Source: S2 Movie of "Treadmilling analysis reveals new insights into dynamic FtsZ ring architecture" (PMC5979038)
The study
The authors put purified FtsZ, a GTP-hydrolysing relative of tubulin from E. coli, on flat supported lipid bilayers made of E. coli lipids, and use fluorescence microscopy to test how it organises without its natural membrane anchors. There are no cells in the experiment.

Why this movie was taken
It follows individual FtsZ structures at an early stage after assembly is triggered with GTP and Mg2+. The protein is FtsZ-YFP-mts: FtsZ fused to yellow fluorescent protein and, at its C-terminal end, a membrane-targeting sequence that attaches it directly to the bilayer. White signal is FtsZ-YFP-mts at or very near the membrane, seen by TIRF microscopy; brighter means more protein. Left panel: wider field with a white box labelled 1. Right panel: enlargement of box 1. The matching figure images were taken every 2 s; the interval is not printed in the movie, and there is no clock or scale bar. The exact protein concentration is not stated for this movie.

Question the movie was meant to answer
How do individual FtsZ structures on the membrane change in shape, size and position over time?

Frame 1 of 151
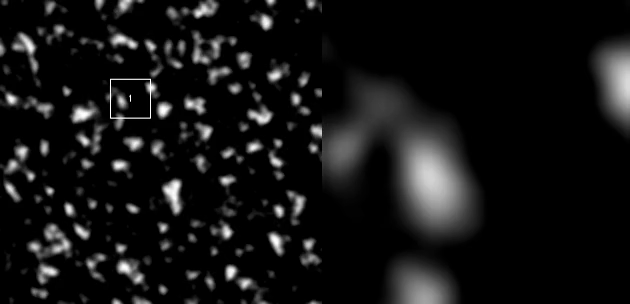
FtsZ, the bacterial tubulin relative, polymerises head to tail when it binds GTP, and because the GTP site is completed at the interface between subunits, assembly itself switches on hydrolysis. GDP-bound subunits hold together less tightly, so filaments constantly lose and regain protein. In E. coli, FtsA and ZipA tether these filaments to the membrane at the division site; here the fused membrane-targeting sequence replaces them, leaving only FtsZ, lipid and nucleotide. The experiment therefore asks what FtsZ can organise by itself: whether filaments stay put, grow, curl, or treadmill by adding subunits at one end and losing them at the other, as FtsZ does in other work.

At this early stage FtsZ has already collected on the bilayer, but as many separate short patches, some elongated or touching, with no continuous network or clear rings. Their uneven brightness means that they hold different amounts of protein; the brighter ones are probably several filaments lying together, since single filaments are too thin to resolve. In box 1, a compact, elongated assembly connects through a fainter, bent arm to a dimmer patch beside it. That arm could be a sparse curved filament or just blurred neighbours. One frame cannot show polarity or turnover.

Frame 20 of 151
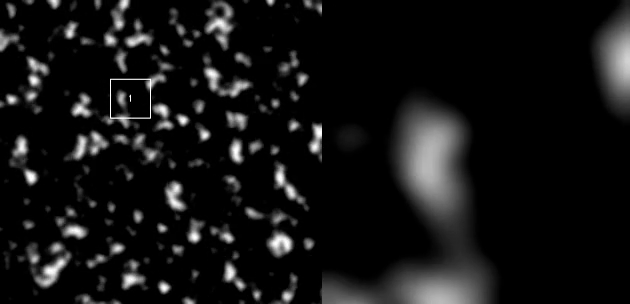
FtsZ assemblies are being remodelled continually, losing and regaining protein while staying on the membrane. In box 1 the faint bent arm and its dim neighbour were short-lived, and a second patch appeared briefly beside the central assembly. That assembly faded to a small, weak remnant over roughly the first two-thirds of the interval, then quickly became brighter and longer, reaching toward the patch below; it now curves, with a thin, dim link to that patch. The loss fits subunits or whole filaments leaving after GTP hydrolysis. The recovery could be growth from the remnant, capture of filaments from solution or joining with the neighbour; sampled this sparsely, it does not show directional treadmilling.

Across the bilayer, patches have also rearranged, and a few arcs and a small ring with a dark centre now stand out among the short pieces. FtsZ filaments are known to be intrinsically curved, so bending and closure of growing filaments is a probable cause, but one ring view cannot show whether it will persist.

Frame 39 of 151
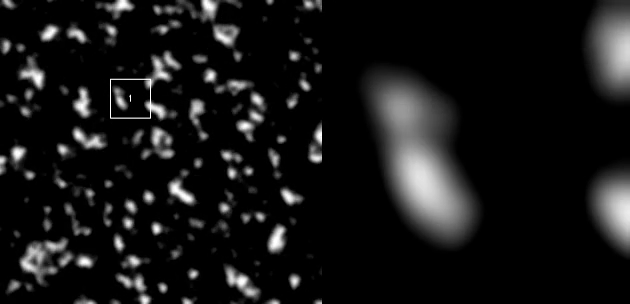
FtsZ exchange is outpacing any lasting architecture: the box 1 assembly keeps its place on the bilayer while its protein content and shape change repeatedly. It first bent into a pronounced arc, dimly linked to the patch below, and then became much brighter and longer as it fused with that patch. Merging therefore supplied part of the gain. While this happened, its densest part moved steadily from the top of the arc to the bottom over about 8 s (if the figure's 2 s interval applies), so mass here travelled anticlockwise. The assembly then lost much of its signal over about 12 s, leaving a dim arc open to the same side, and has now refilled into a straighter, two-part body. Such swings are about as fast as FtsZ exchange in living Z rings, where recovery half-times of roughly 9-30 s are reported (PMC2432035). The repeated bending to one side fits intrinsically curved filaments; the straighter form could reflect newly joined filaments with a different alignment. Treadmilling remains unproven, because joining and sliding could produce the same shift.

The earlier small ring did not hold its form: it gave way to arcs and clumps, and an irregular loop now lies nearby. A larger cluster elsewhere has also developed dark gaps, so closure seems possible but not yet stable.

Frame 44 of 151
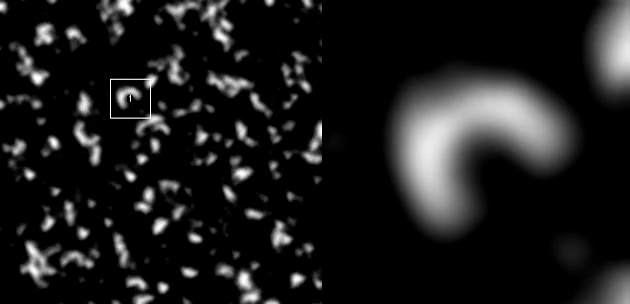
FtsZ in box 1 has now shown sustained growth in one direction along a curve. The two-part body first broke up, leaving a short rod between two dim fragments. That rod then became a bright arc, and over the last three steps (about 6 s if the 2 s interval applies) its upper end advanced clockwise by roughly 80 degrees and bent back round the centre, making an open hook. The opposite end stayed nearly in place and bright, so the assembly gained protein rather than sliding or simply bending. Subunit addition at a preferred end of aligned, intrinsically curved filaments probably explains this; short filaments joining at the tip could look similar. Treadmilling would also need matching loss at the rear, which is not evident yet.

Elsewhere closure remains fragile: the irregular loop near box 1 has given way to an open arch, and the large gapped cluster to a branched clump.

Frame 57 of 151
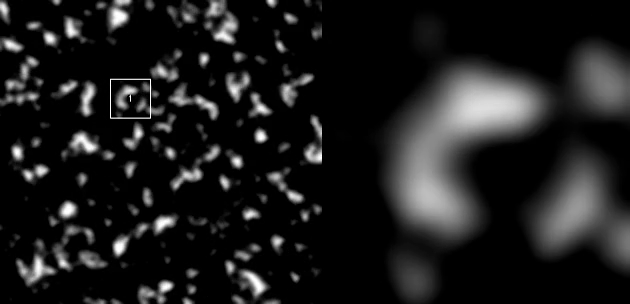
FtsZ in box 1 closed a complete ring for a single step, then broke it. The hook first tightened into a horseshoe, reopened into a wider arch with one arm reaching outward, and bent both arms inward. One step before now the arms met, enclosing a dark centre with unbroken though uneven signal all round. Within the next 2 s (if the 2 s interval applies), gaps opened at the bottom and in the clockwise arm, leaving a bright C and a separate piece. The dimmest link, between rear arm and crown, survived and brightened, so low protein content alone does not explain where the ring failed; local loss of GTP-bound subunits or strain in the bent filaments is possible. The changing width suggests that filaments can slide, bend or be replaced, so their intrinsic curvature does not fix one diameter.

The densest FtsZ region moved clockwise from the rear arm to the crown, as directional turnover would predict. Yet the rear end later brightened and extended inward instead of retreating, so treadmilling gains only partial support.

Nearby, the cluster near the lower edge briefly curled around a dark centre before becoming a compact rod, again showing closure to be reversible.

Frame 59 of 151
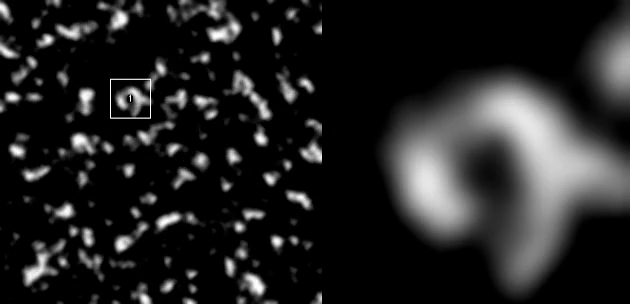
FtsZ has resealed the ring on one side while opening it on another, so the gap itself has travelled clockwise. First the rear arm of the C joined a dense patch at the bottom, probably the severed piece shifted clockwise, leaving only the right side open. One step later (about 2 s at the figure's interval), the crown continued down that right side in an unbroken arm, while the link at the bottom thinned, leaving the rear arm as a blunt, bright end.

Gain at the leading end and loss behind it is the paired behaviour expected of treadmilling by aligned filaments, and strengthens that case. It also suggests that the rear's earlier growth may have come from filaments joining there. Such a large advance in one step, however, probably includes capture of whole filaments.

The new arm overshoots the rear end and sends a branch outward to a neighbouring patch, so the assembly is nearer an open spiral than a closed ring, and different filaments probably follow different paths.

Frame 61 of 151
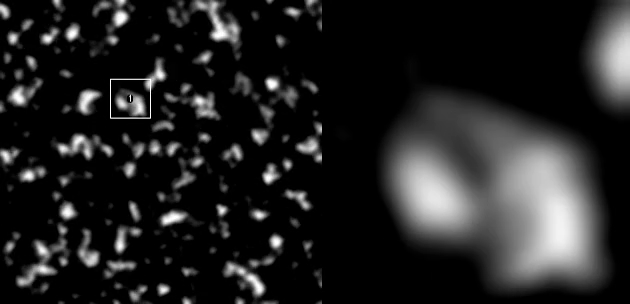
FtsZ has shifted its mass clockwise again, from the crown into the right arm, and lost the open spiral's clear outline. First the crown dimmed while the right arm reached farther down, and the outward branch swung up toward the neighbouring patch, partly separating from the crown as a distinct strand. This supports the idea that different filaments were following different paths. One step later the branch was gone, the crown was a thin, dim strip, and the right arm was thick and bright, densest low down.

Rear loss with forward gain again fits treadmilling, but the sudden thickening suggests that the branch's filaments aligned laterally with the arm, or that new ones landed there. The rear arm did not follow: it remains a compact, bright rod in place, so only part of the assembly behaves directionally.

The central space has narrowed to a slit, with dim signal bridging rod and arm below. This is probably blur or sparse filaments rather than true closure.

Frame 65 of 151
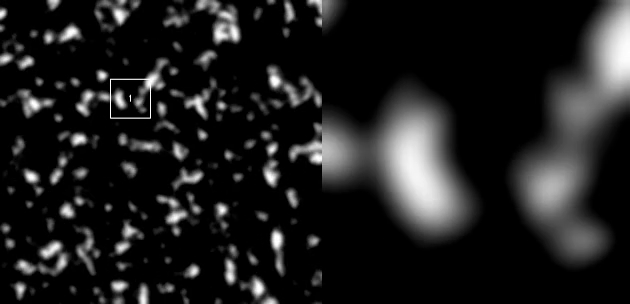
FtsZ first carried the gap clockwise once more, then the ring came apart. The dim bridge between rod and right arm filled in, so it was probably sparse filaments rather than the blur I favoured earlier. Within two steps the crown vanished, leaving a U open at the top. Loss at the trailing side with gain ahead again fits treadmilling.

The next two steps broke the pattern. The bottom link, already weakening as the crown cleared, thinned to a dim thread and then parted, and the right arm shortened from its upper end, kept a dense lower part for one step, and then fell to a few weak beads linked to the neighbouring patch above. The thinning of the link is gradual, but the sudden loss of the arm suggests that whole filaments detached or were redistributed after hydrolysis, with nothing replacing them.

The rod persisted. Its upper end lengthened modestly, in the clockwise direction, and it is now an arc curved toward the former centre, so it may seed a new ring. This weakens my view that it was not behaving directionally.

Near the upper edge, an elongated cluster has curled around a dark centre, so closure recurs elsewhere.

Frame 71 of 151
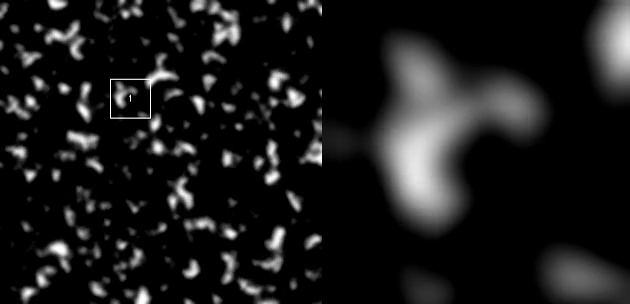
FtsZ in the persistent rod is now building a new ring arm, which supports the guess that the rod could act as a seed. The rod's lower end stayed almost fixed while the upper end became the active site. A dim patch appeared beyond it and largely faded within a step, then a fainter extension re-formed there and held. In the last step (about 2 s if the 2 s interval applies) the rod's upper part sent a second arm over the former centre, curving clockwise like the lost crown.

The fork suggests that filaments in one bundle splay apart, some bending along their intrinsic curvature and others running outward. The arm is probably not simple tip growth: separate pieces lay on that side just before, and the upper one vanished as the arm appeared, so capture or joining is likely. Without loss at the lower end, this is directional growth rather than demonstrated treadmilling.

The old right arm's weak beads went first, within one step, as the neighbouring patch swelled; their filaments may have merged into it or detached.

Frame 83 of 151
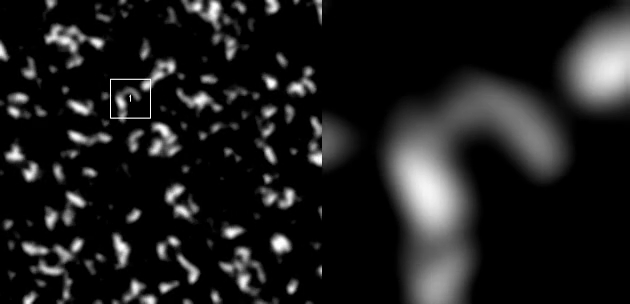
FtsZ in box 1 has resolved its fork in favour of the curved path, but the new arm does not keep one shape. The outward prong broke into a faint patch and faded, while the inward arm first shortened, then grew from the rod into a thin hook about 8 s into this 24 s interval (at 2 s per frame). It opened out again within a step, pointed outward for several more, and curled back into a hook only late on. One step before now the arm straightened completely and ran without a break into the neighbouring patch; in the last step it came free and hooked again, its tip turned down the far side.

These reversals argue against simple end growth. Swinging or sliding of the arm, and filaments exchanged with the neighbour, probably contribute as well as subunit addition. Capture by the neighbour can evidently override the arm's curvature, for a step at least. The arm's base is now dimmer than its outer part, as gain ahead and loss behind would give, but severing from the neighbour could leave the same pattern.

The rod stayed bright and in place. A new assembly appeared below it, linked to its lower end, spread sideways, then narrowed into a downward extension. It may have supplied filaments when the rod rebrightened, helping mask loss at the rear, but the direction of transfer is not visible.

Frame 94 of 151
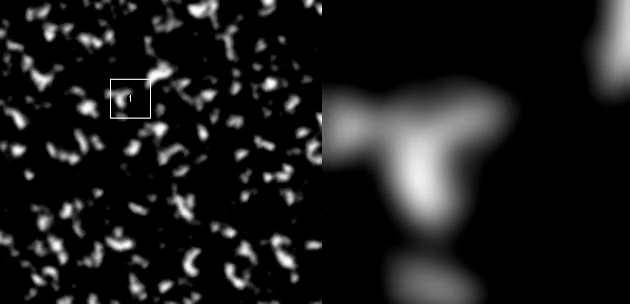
FtsZ has lost its second attempt at a ring in box 1, while the rod that seeds it survives. The arm first reached farther down the far side, with a brief faint link to the neighbouring patch. It then lifted, straightened toward that patch and dimmed, and within about 4 s (at 2 s per frame) all but a short stub beside the rod vanished. The arm was probably down to few filaments, easily severed after GTP hydrolysis; its straightening again suggests that contact with the neighbour can override intrinsic curvature.

Treadmilling alone would erode the arm's base first. Here the leading part went, so breakage, detachment or transfer to the neighbour is more likely.

The assembly below nearly vanished in the same step that the rod became broadest and brightest, which fits filaments joining the rod. It then came and went, was absent for a step, and has re-formed in the last two steps. The rod dimmed only slightly while it was missing, so this supply is not essential; exchange with solution or a more stable bundle probably helps. The stub has since thickened and lengthened clockwise, while a patch on the opposite side has joined the rod's top, making a fork again.

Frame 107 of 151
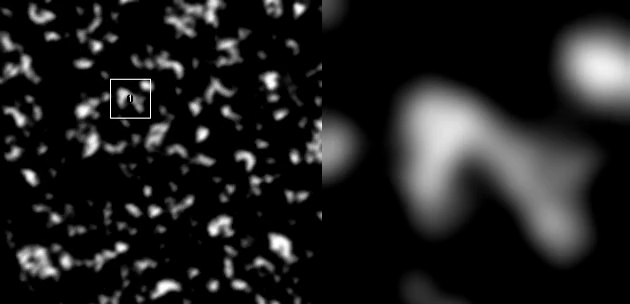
FtsZ is making a third attempt at a ring from the same seed, and this time the rod's dense region has also shifted clockwise. The outer branch left first, resolving the fork again in favour of the curved path, and the stub lengthened until rod and arm made one smooth crescent. The arm reached toward the neighbouring patch, then curled inward into a small horseshoe as the rod dimmed and the crown became densest. That is gain ahead with loss behind, and it weakens my suggestion that the rod is an unusually stable bundle.

The last 8 s or so (at 2 s per frame) look less orderly, because other filaments joined. A long curved strand had grown in from a cluster outside the box until it touched the horseshoe. In the next step the horseshoe became a nearly filled disc, still linked to that strand and only slightly dimmer at its centre; one step later the link was gone. The mass then cleared inside to leave a bright crown and a straighter arm forked at its tip. Merging with the strand probably filled the middle, since tip growth alone would not. The rod's lower end stayed nearly in place, so loss there may be partly replaced.

Near the lower left FtsZ has gathered into a larger, gapped cluster.

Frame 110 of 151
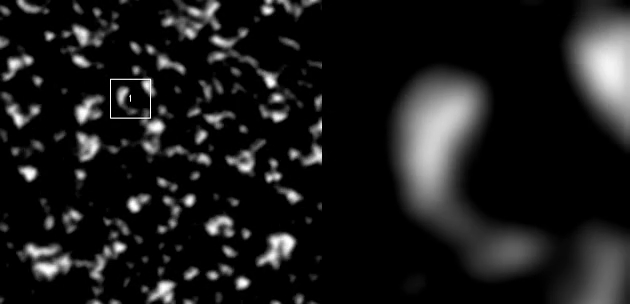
FtsZ has again opened its ring on one side while linking up on the other, but this time the gap jumped the opposite way from the first attempt. The arm's outer spur went first, leaving it straighter and slightly longer, with the ring open at the bottom. Then, within about 2 s (at 2 s per frame), the arm lost its connection to the crown and a strand appeared joined to the rod's lower end instead, so the bottom was bridged and the upper right opened. If that strand is the old arm, its FtsZ shifted clockwise from the right side toward the bottom with loss at its base, as treadmilling would do. So large a switch in one step, however, probably involved severing at the crown and capture by the rod. The strand first bent away from the ring's centre, which tip growth along intrinsic curvature would not predict; one step later only a dim tail remained, now following the ring's curve.

The rod stayed bright with a short clockwise hook, but its tip did not advance in the last step. The result is an open C, not a closed ring.

To the right of the box, another hook has curled around a small dark centre, so closure recurs.

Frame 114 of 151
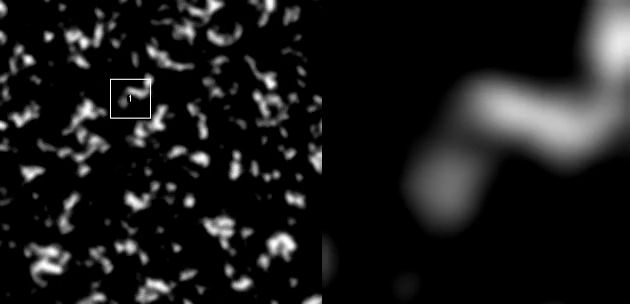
FtsZ has now moved most of its mass off the long-lived rod and into the crown ahead of it, the clearest pairing yet of loss behind with gain in front. The dim tail at the rod's lower end went within one step, so last note's reconnection there was only transient. In the same step the hook grew clockwise into a long arc that faintly touched the neighbouring patch. The crown then fanned out, probably as filaments splayed, and resolved into a sharply bent arm turned inward, clear of the neighbour.

In the last step (about 2 s if the 2 s interval applies) the rod faded to a weak patch, barely linked to a bright crown. Its lower edge hardly retreated, so its filaments thinned out rather than eroding neatly from one end. Treadmilling fits, but some probably detached. The arm has joined the neighbour in a zigzag, so capture or merging again competes with curved growth.

To the right of the box, a beaded, gapped ring has held a dark centre for several steps.

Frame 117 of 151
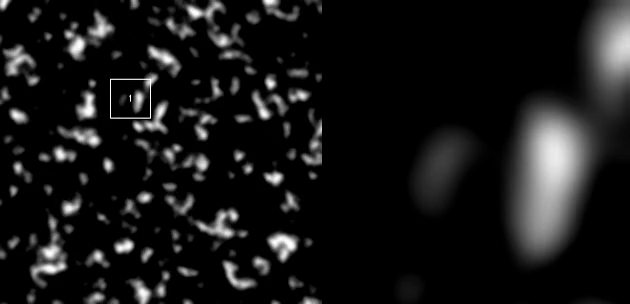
FtsZ has now carried its mass from the crown into the ring's right arm, with both ends moving clockwise, the most complete treadmilling-like step so far. The crown first broke from the old rod and contracted into a bright wedge whose point grew downward. Over the next two steps (about 4 s if the 2 s interval applies), its trailing side cleared while the point lengthened into a rod that now leans inward along the ring's curve. The dimmer leading end probably holds fewer, newly added filaments. Pivoting or sliding of the bundle could contribute, since subunits cannot be followed.

The link to the neighbouring patch thinned almost to nothing, so the merger hinted at last time did not last and the curved path won. The long-lived rod is now only a dim remnant, so it was a persistent site but not a permanent one.

To the right of the box, the beaded ring opened into an arch, then separate arcs.

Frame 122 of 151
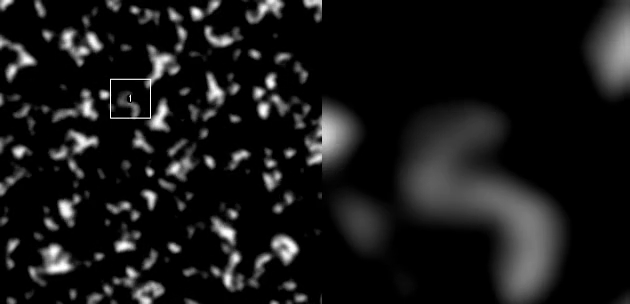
FtsZ in box 1 carried its mass clockwise once more, then spread into a thinner, differently arranged assembly. The right arm first cleared from above while its lower end turned inward, the gain ahead and loss behind expected of treadmilling. It then thickened into a dense corner that briefly joined the old rod's remnant below, making a ring open at the top. That link parted within one step (about 2 s if the 2 s interval applies), leaving a bright arc along the bottom.

The last two steps break the pattern. The arc dimmed and its trailing end reappeared higher up, then a bridge joined it to the remnant across the former centre, forming an S. Treadmilling would not refill the rear, so filaments probably detached while others landed or rearranged. The S need not mean reversed curvature: from the shared junction, both branches bend clockwise, so it is probably two strands joined.

Near the lower right, a cluster has curled around a dark centre that has held for several steps, a steadier closure than box 1 achieved.

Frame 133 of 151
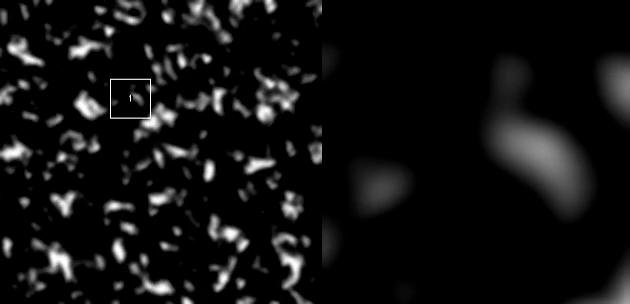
FtsZ in box 1 split its S into two strands, supporting the earlier reading that it was a junction. The upper one then made a clear clockwise passage. Within about 4 s (if the 2 s interval applies), the bridge parted, leaving an arc with its leading end brightest; its trailing limb then cleared, and by about 10 s the mass had become a rod on the upper right side. Rear loss with forward gain fits treadmilling of aligned filaments, although rotation of the bundle could contribute.

That progress then stalled. Over the last 12 s or so, the rod tilted back and forth and shifted slightly outward, becoming a short arc instead of sweeping along the bottom. Midway through, a strand from the left ran across the former centre and joined it for one step. Pivoting, or lateral loss and capture, probably explains this better than end growth. The lower strand broke up and vanished, and near the old seed site only a small, dim patch left by the broken cross-strand remains, so little is available to close a ring.

The lower-right ring opened, closed again around a dark centre more than once, and is now a hook with a tail. A new open loop has curled near the upper edge.

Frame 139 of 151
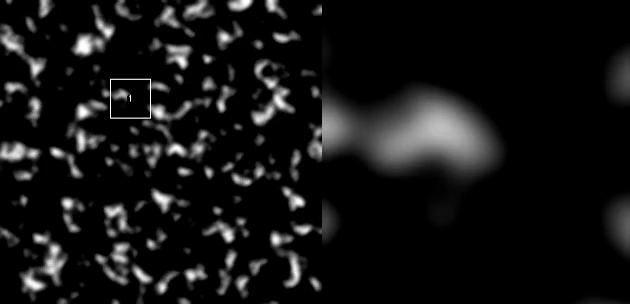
FtsZ has lost its old arc in box 1 and begun a new one on the opposite side, so my view that little remained to close a ring was premature. First the old arc extended down the right side, then its rear cleared and it shortened to a compact patch beside the neighbour, consistent with treadmilling ahead of breakage or merging. Within about 6 s (if the 2 s interval applies) the whole assembly had moved outward.

Meanwhile a separate small patch persisted on the left. As the right-hand patch vanished, a thin bridge joined this patch to a new piece nearer the centre; one step later they formed a bright, bent arch. Such a jump is probably landing or capture of filaments, although sideways sliding of the lost patch is possible. In the last step the arch's far end drew back while its crown brightened, so this is not clockwise tip growth.

To the right, a dim ring opened into a hook within one step, so closure remains reversible.

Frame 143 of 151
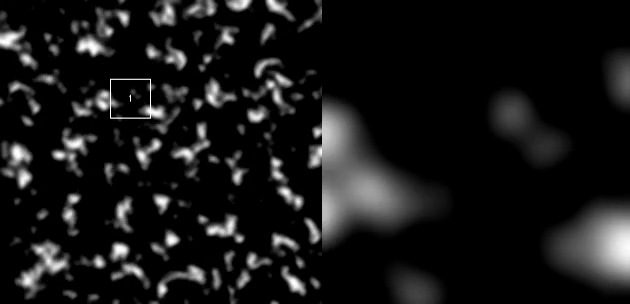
FtsZ in box 1 has severed its new arch, and the two halves met different fates. Within one step (about 2 s if the 2 s interval applies), the bright crown parted. The outer half joined the patch at the box edge as a straight rod; over the next two steps its inner end drew back while the edge became brighter. Loss inside with gain outside could be treadmilling away from the old ring, but merging with the neighbour is equally likely. That dense mass then split into lobes, and a dim point now reaches back inward.

The isolated half shrank and dimmed almost in place to two faint dots. This fits GTP-hydrolysing filaments losing subunits faster than they regain them, so small fragments are probably less able to sustain themselves. The arch was therefore another short-lived assembly, and no ring is forming here.

Elsewhere FtsZ still curves: near the lower edge short pieces became a long, shallow arc, probably by joining, while the upper-right hook opened into an arch.

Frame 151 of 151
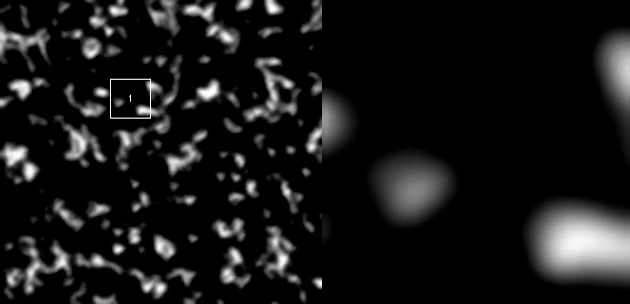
FtsZ has abandoned the original ring site in box 1, while curved assembly continues around it. The two dim dots disappeared within about 4 s (at 2 s per frame), and a weak patch that appeared near them lasted only a step or two. This fits net disassembly of fragments too small to sustain themselves. The left-hand mass also withdrew; a separate patch later appeared inside the box, briefly linked to its remaining edge, probably by landing or regrowth. The bright assembly at the lower right edge, not the older neighbour above it, tilted, reached inward and shortened to a rod, and it now meets a long, curved strand outside the box.

Near the upper left, a clump has rounded into a compact, ring-like body in the last two steps, and a smaller one has formed lower down. Their centres are only slightly dimmer than their rims, so a partly filled clump is also possible. Box 1 gave the clearer case: one closed ring for a single step, repeated curved growth and several clockwise passages consistent with treadmilling, interrupted by severing, capture and loss. FtsZ can therefore close a ring without FtsA or ZipA, but here it does not keep one closed.

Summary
FtsZ polymerises with GTP, and hydrolysis then weakens the filaments, so membrane-bound assemblies constantly gain and lose protein. Times assume 2 s per frame. At the start, FtsZ formed separate short patches. From about 76 to 86 s, one assembly in box 1 grew clockwise into a hook; at about 110 s it closed a complete ring for a single frame, then broke and re-formed as an open spiral with a moving gap. That structure came apart by about 128 s, leaving a bright rod. The rod seeded a second arm, which for one frame fused with a neighbouring patch and was lost by about 186 s, and a third crescent, disturbed near 206 s when a strand from outside merged with it. Between about 220 and 232 s, the mass left the rod for the crown and then the right arm. One further clear clockwise passage gave way to severing and loss, and by 300 s the original site was largely abandoned. Across the bilayer, FtsZ had meanwhile organised into longer curved strands and branched clusters, with small rings opening and closing along the way. Intrinsic filament curvature, treadmilling, capture and breakage together probably explain this.

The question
The movie answers this partly. It shows shape and size clearly: FtsZ structures change within a few seconds between patches, rods, arcs, hooks and brief rings (frames 39–59), with no steady enlargement in box 1. Position changes mainly by redistribution: mass advances clockwise by gain ahead and loss behind (frames 41–63 and 111–128, fastest near frames 113–119, when the densest part swept about 100 degrees in 12 s), while a rod site persists for much of the movie. This supports treadmilling but does not prove it, because subunits and polarity are not resolved and abrupt jumps show fusion with neighbours (frames 28–31, 82 and 102–104) and suggest detachment or sliding. Box 1 closed a ring for one frame only (frame 56), and a ring near the lower right stayed closed for a few frames (120–122), so closure is possible without FtsA or ZipA but was not durable here.

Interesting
1. FtsZ in box 1 mostly turned clockwise, in line with the conserved direction reported for FtsZ vortices on flat membranes (PMC8175707). It was not invariable: mass moved anticlockwise during a merger at frames 27–31, the gap jumped anticlockwise at frame 109, and no net direction remained late on. Filament polarity combined with a fixed curvature at the membrane could explain the bias. I am moderately sure of the direction here, but one site cannot establish a general handedness. Automated tracking of many early assemblies, single-molecule imaging and a GTPase-deficient mutant would test it.

2. One rod site launched three arcs (about frames 41–59, 71–88 and 96–113). A surviving bundle could act as a seed, or a membrane feature could retain FtsZ. I am fairly sure that the site was reused, but the arcs shrank, hooked and merged too irregularly to call this periodic. Comparing nucleation maps with lipid-dye images, and bleaching the rod, would separate these.

3. FtsZ formed longer, more connected strands by frame 151 than at frame 1: the bright area rose by about a third and the longest strands roughly doubled in length, while the brightness of occupied membrane hardly changed. Rising surface coverage could favour end-to-end and lateral joining. Well-defined rings did not become clearly more frequent over this period, so longer strands alone did not make closure likelier. I am fairly sure of the trend but unsure of the cause. Varying protein concentration while measuring density, strand length and ring lifetime would test it.

